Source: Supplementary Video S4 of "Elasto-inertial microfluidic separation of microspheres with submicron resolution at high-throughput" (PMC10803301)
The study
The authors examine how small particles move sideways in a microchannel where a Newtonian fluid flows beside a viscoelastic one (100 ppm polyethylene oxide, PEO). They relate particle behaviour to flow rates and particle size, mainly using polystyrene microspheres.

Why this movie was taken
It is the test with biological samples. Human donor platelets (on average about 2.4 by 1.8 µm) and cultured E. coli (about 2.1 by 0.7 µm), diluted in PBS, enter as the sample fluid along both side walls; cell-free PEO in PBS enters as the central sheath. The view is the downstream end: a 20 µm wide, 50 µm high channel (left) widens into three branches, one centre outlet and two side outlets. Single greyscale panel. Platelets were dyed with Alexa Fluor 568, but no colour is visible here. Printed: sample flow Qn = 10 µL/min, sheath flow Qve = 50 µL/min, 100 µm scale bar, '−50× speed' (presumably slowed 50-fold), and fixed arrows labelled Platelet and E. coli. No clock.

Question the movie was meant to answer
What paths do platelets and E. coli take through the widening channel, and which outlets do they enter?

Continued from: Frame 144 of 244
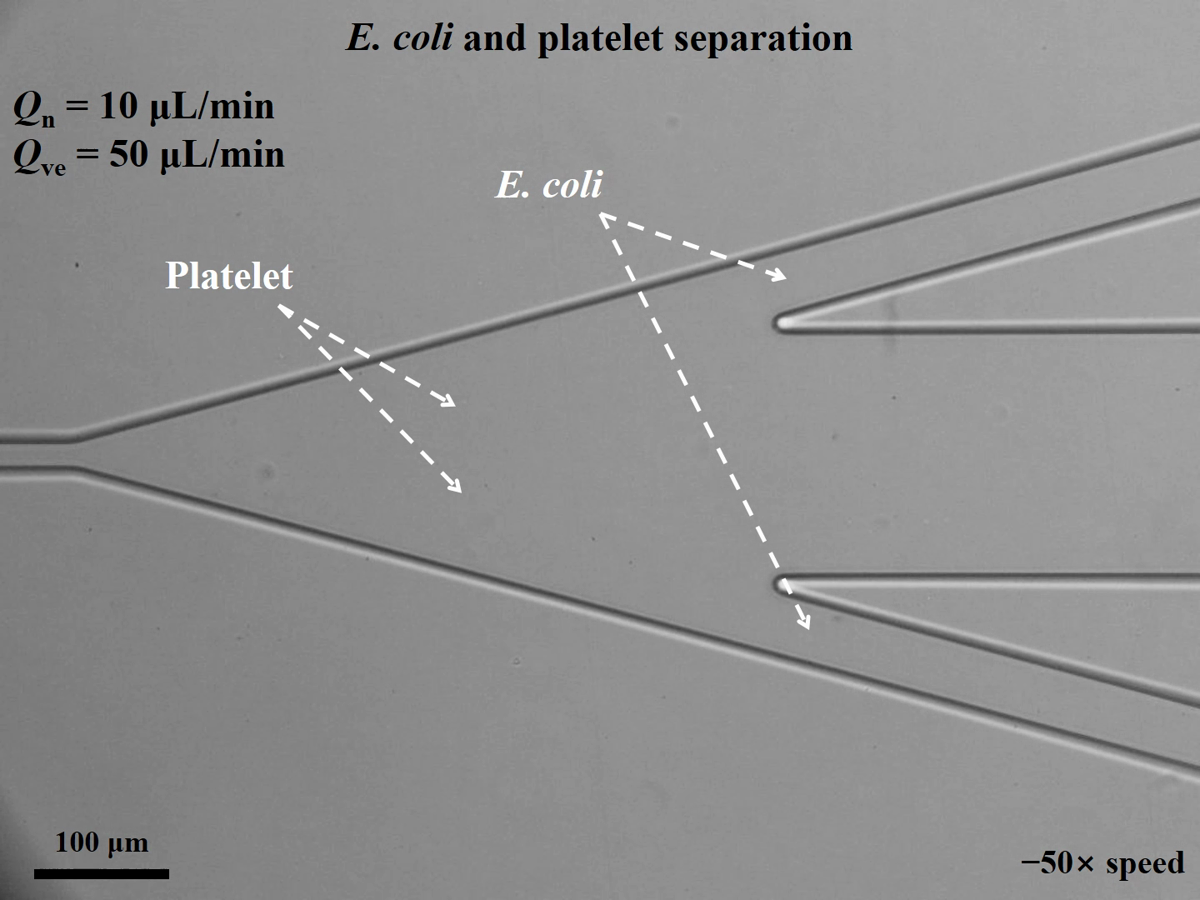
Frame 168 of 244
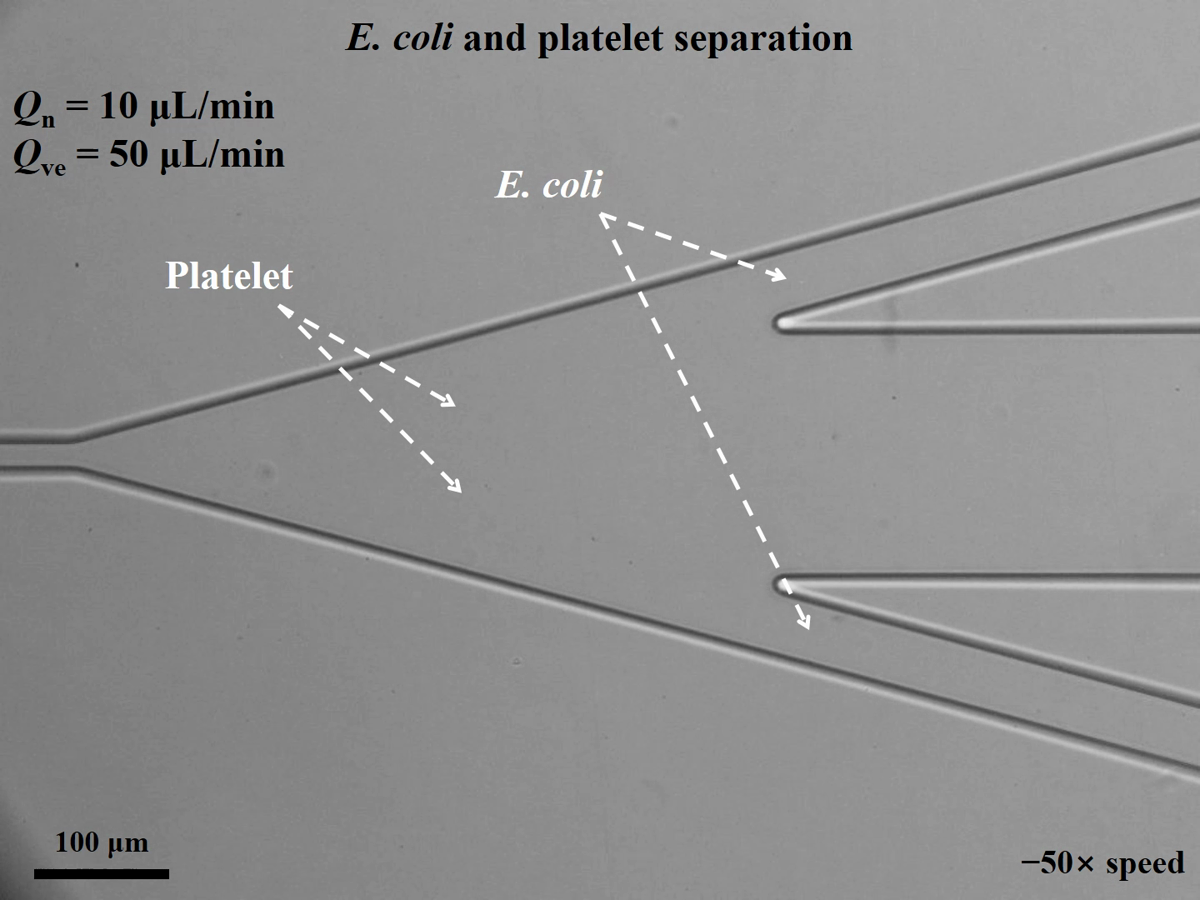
Both outcomes of the sorting are clearest here. About ten cells enter the centre outlet, five from each file. One other cell crosses the widening nearly 80% of the way from midline to upper wall and passes outside the divider into the upper side outlet. Others run along the upper and lower side outlets. The files near 40% of that distance fit platelets in the PEO, and the outer path fits E. coli left in PBS.

The authors' platelet arrows agree with these paths. They end on either side of the midline, not on it, and the visible cells do form two streams, one from each wall, that enter the core without merging. The arrow tips lie roughly 55 µm from the nearest wall, whereas each PBS layer there is probably only about 25 µm wide. Platelets on those paths are well inside the core and safely bound for the centre outlet. The cell on the outer path lies close to where the PBS layer should end, so a small platelet that migrated too little cannot be excluded.

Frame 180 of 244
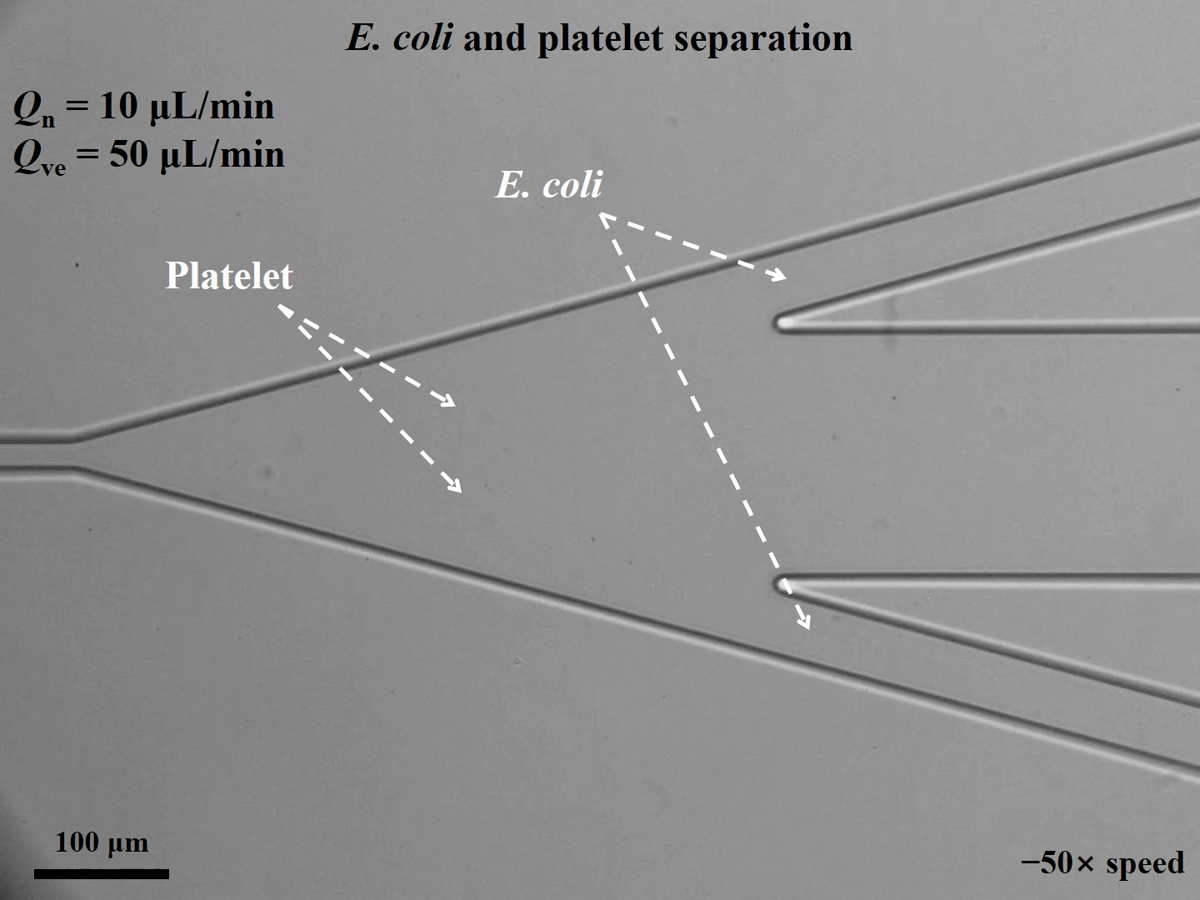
The cell that took the outer path past the upper divider now runs on to the far end of the upper side outlet, so it can be followed from the widening almost out of view. On the opposite side, one cell moves along the lower side outlet and another approaches it through the widening, close to the wall. About four more cells enter the centre outlet, all in the lower file. The routes expected for bacteria are therefore used on both sides.

Direct contact between the two cell types could also limit sorting. In other work, some E. coli strains bind platelets, often through antibodies that bridge the bacterium to the platelet receptor FcγRIIA. A bacterium attached this way would probably be pushed sideways with its larger partner and leave by the centre outlet. Dilution in PBS reduces both plasma antibody and collisions, and strong shear may break weak bonds, so such pairs are probably rare here. None is resolved, and this view could not distinguish a pair from a large platelet.

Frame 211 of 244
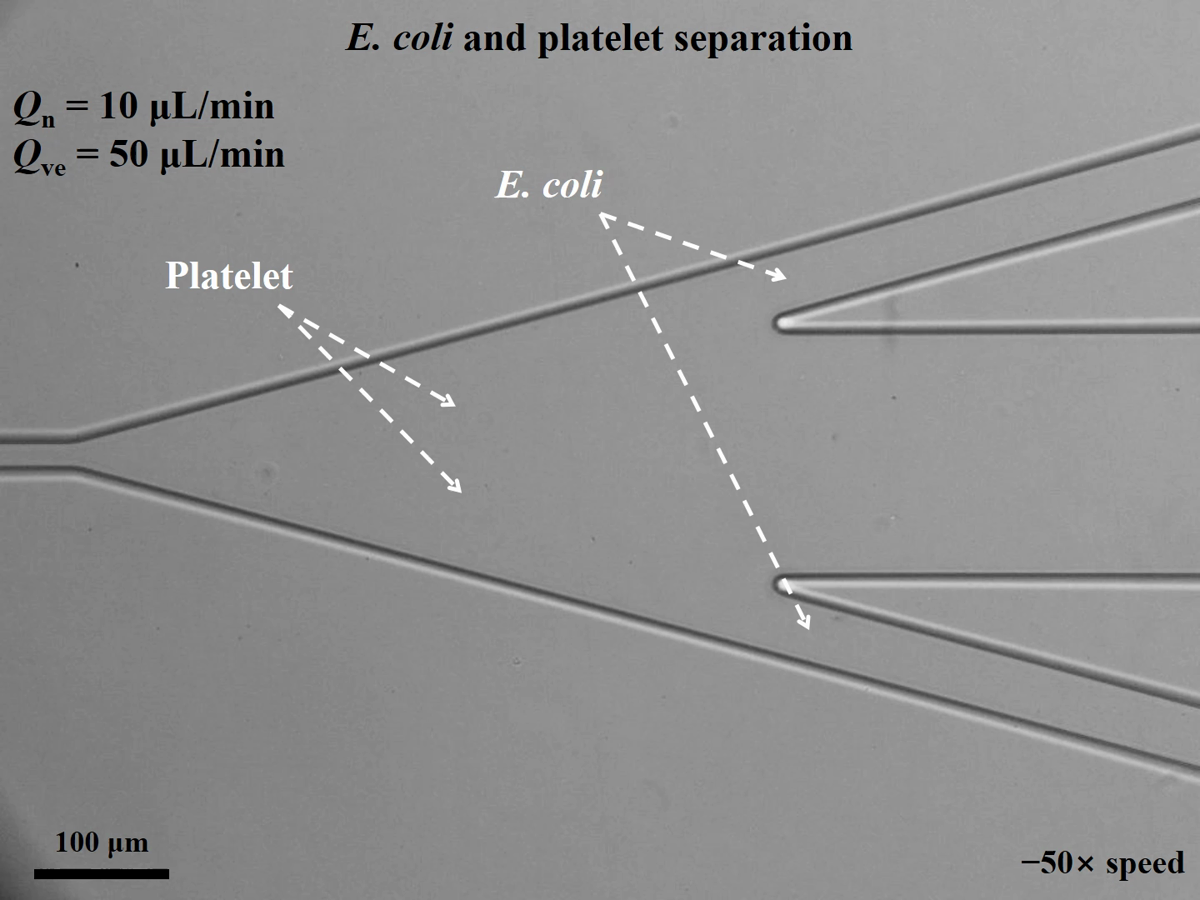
Two cells travel down the lower side outlet in this interval. One continues from the widening, where it kept close to the wall, and fits E. coli left in PBS. The other is brighter, slower and stays about 10 µm from the inner side of the branch, next to the divider. It probably only just missed the centre outlet, so it could be a platelet that migrated too little. About eight cells enter the centre outlet, and the bright speck there in the latest frame is one of them, followed over two earlier pictures from the upper file.

How the platelets were stained could qualify my earlier remarks on softness and activation. Alexa Fluor 568 is usually coupled to a probe, and the probe is not named here. If it was phalloidin, which binds actin filaments inside the cell, the platelets were probably fixed and permeabilized, making them stiffer and unable to activate. An antibody to a surface receptor could label living platelets instead. Size-based sorting should work either way, but deformation would matter less in fixed cells.

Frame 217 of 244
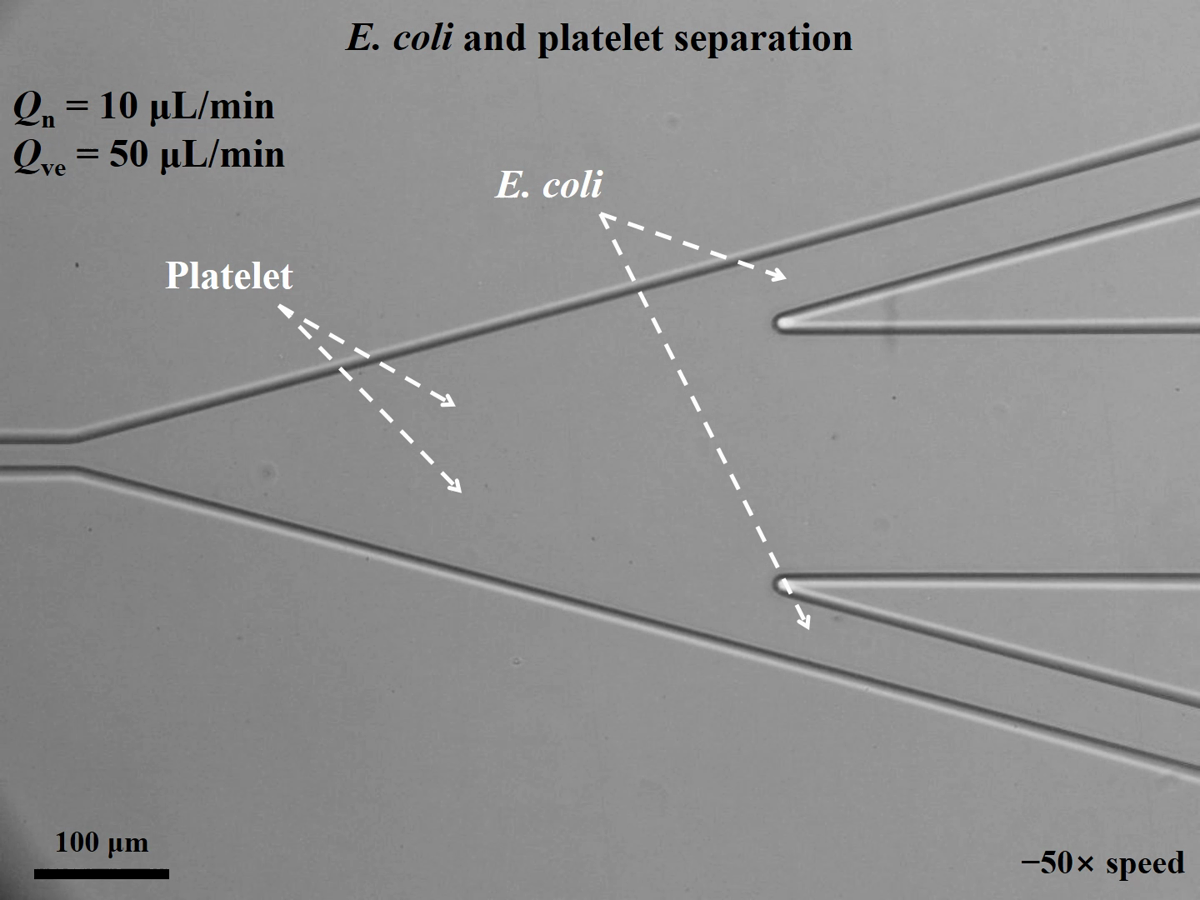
The bright cell seen in the centre outlet at frame 211 is gone because its next step would carry it out of view; it did not fade or stick. Behind it, a lower-file cell moves from the widening toward the centre outlet. If the earlier timing holds, only about 5 ms has passed, so few arrivals are expected. No cell is followed along a side outlet within this short interval. The round spot past the narrow channel keeps its place against the flow.

One feature could complicate treating E. coli as a simple rod. Many strains carry flagella several micrometres long, comparable to or longer than the estimated width of the upstream PBS layer, so a filament could reach into the PEO while the cell body stays outside. Flagella are only about 20 nm thick, so they probably add little sideways push, and strong shear may break them. Whether this strain has flagella is not stated, and none could be resolved here.

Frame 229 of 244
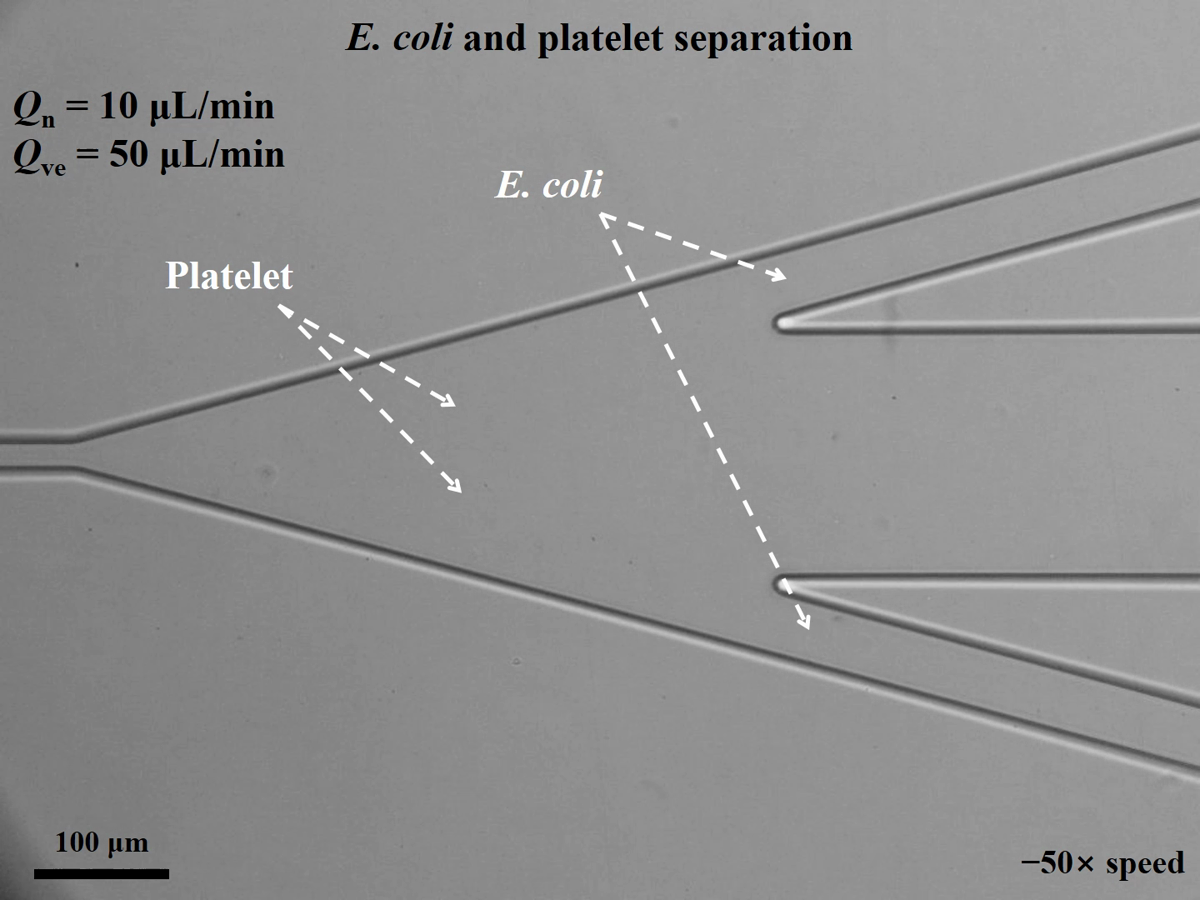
Cells again leave by both routes. Lower-file cells pass the dividers into the centre outlet, and one speck moves along the upper side outlet over the first pictures of the interval, about 105 µm at each step, as a bacterium left in PBS should. The round spot past the narrow channel and the mark beside the lower divider stay in place against the flow, so neither is a cell being sorted.

If sorting works as intended, the two populations should leave at different dilutions. On the earlier estimate of outlet flows, bacteria entering in 10 µL/min of PBS would leave in about 12 µL/min through the two side outlets, nearly undiluted. Platelets would spread into roughly 48 µL/min through the centre, about a fivefold dilution. That would suit bacterial detection, for example in stored platelets, where contaminants are rare. The paths seen here support the split, but cell counts from each outlet, or fluorescence from the dyed platelets, are needed to say how pure each stream is.

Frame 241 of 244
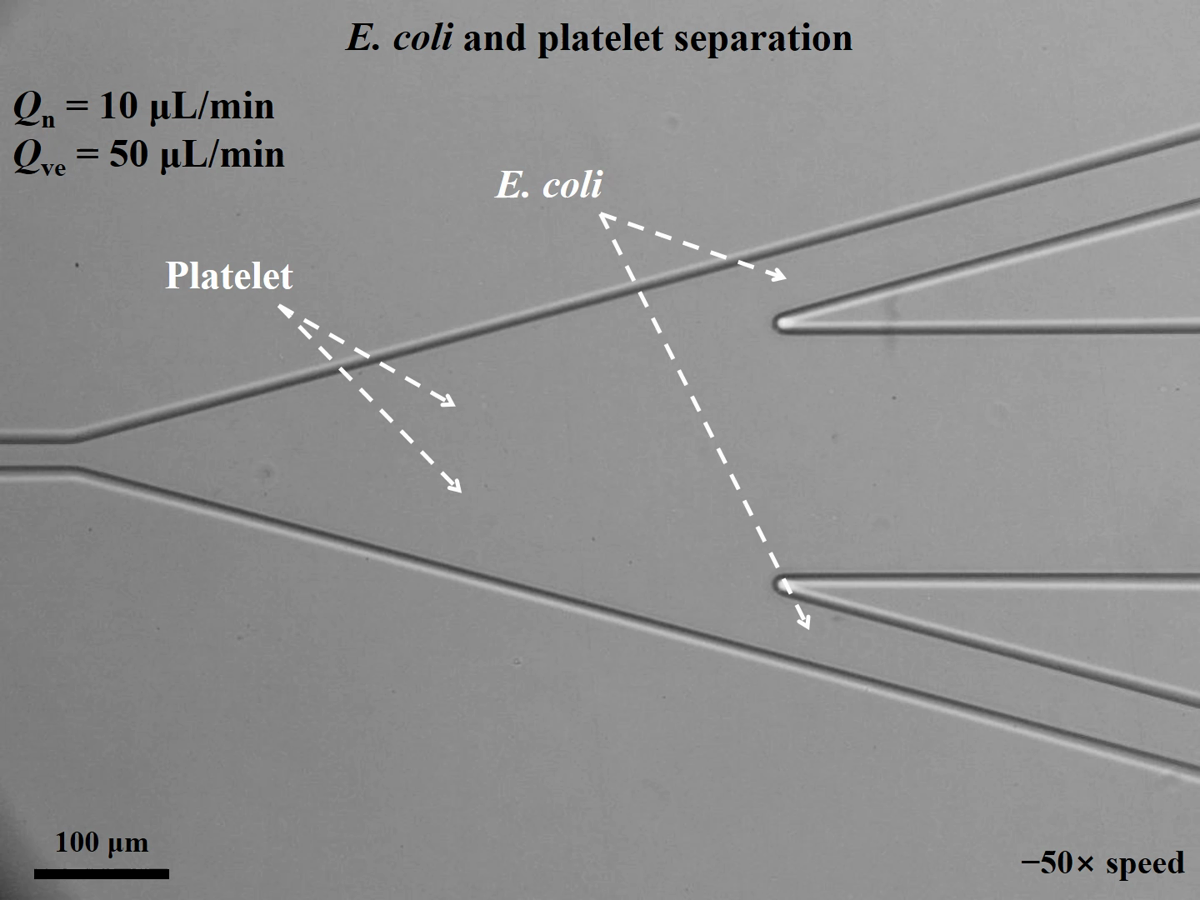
Probable platelets are still entering the centre outlet near the movie's end. Two neighbouring upper-file cells can be followed over four pictures, from the middle of the widening past the upper divider around frame 235 and down the centre outlet to frame 241. They advance about 155–160 µm at each new picture, close to the earlier flow estimate. They cross the widening about 40% of the way from midline to wall, in line with the upper platelet arrow, which places them in the PEO core. The pair is about 8 µm apart at the divider and drifts slightly apart afterwards, so these are two separate cells rather than a clump. Lower-file cells also run down the centre outlet.

No cell is followed confidently into either side outlet in this last interval. Given how few and faint the side-outlet cells have been, that short gap is not evidence that E. coli changed course. The identity of every cell still rests on its path, since size and shape remain unresolved.

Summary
The system sorts human platelets from E. coli by how strongly flow pushes each sideways. Both enter in PBS beside the walls of the narrow channel. From work on similar co-flows, stretched PEO and inertial lift should drive the bulkier platelets into the central PEO, leaving the thin bacteria in PBS. Most migration should occur upstream; the widening then spreads small offsets between the outlets.

The movie shows this, faintly. Cells appear as compact specks that jump about 160 µm in the centre outlet each time the picture renews, roughly every third frame. If playback is near 25 frames per second, the movie covers about 0.2 s and the cells travel near 65 mm/s. About 80 cells can be followed over at least three pictures into the centre outlet, 40 from the upper file and 43 from the lower, with only a few expected by chance. About 18 tracks enter or follow the side outlets, roughly four of them expected by chance. The fixed marks are not cells, and no clump or deposit appears on the divider tips.

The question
Platelet-like cells take two paths, one on each side of the midline and about 40% of the way to the wall, and enter the centre outlet about 40 µm inside the dividers (clear cases: frames 11–20, 53–62, 133–141, 232–241). A smaller group crosses the widening nearly 80% of the way to the wall and leaves by either side outlet (clear cases: frames 120–133 and 162–177 in the upper one, 177–189 in the lower). These paths match the authors' arrows for platelets and E. coli. The cells are identified by path, not by shape, because the spots are near the resolution limit. Side-outlet cells are somewhat fainter on average, as thin bacteria should be, but the two groups overlap. The movie therefore supports the sorting without measuring its purity.

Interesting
First, the platelets stop well short of the midline and form two separate streams, and those traced far enough back hold their relative position through the widening. Migration is probably finished in the narrow channel and weakens once cells are inside the PEO. Confidence in the streams is high, in the cause moderate. Imaging the dyed platelets at several points along the narrow channel would test it.

Second, about 80 cells in the centre outlet from roughly 30 nL of sample is nearly three per nanolitre, as expected for blood diluted about a hundredfold. Far fewer cells appear at the sides, so either bacteria were scarcer or most were too faint to detect. One bright cell beside the lower divider (frames 192–205) may be a platelet that just missed the centre. Counting both cell types at each outlet would settle this.

Third, no large clump or growing deposit appears, despite high estimated shear. Platelets may stay unactivated during brief exposure, or may have been fixed. Confidence is low, because 0.2 s is short and small clumps would be missed. Measuring P-selectin and clump size before and after a longer run, using unfixed platelets, would test this.

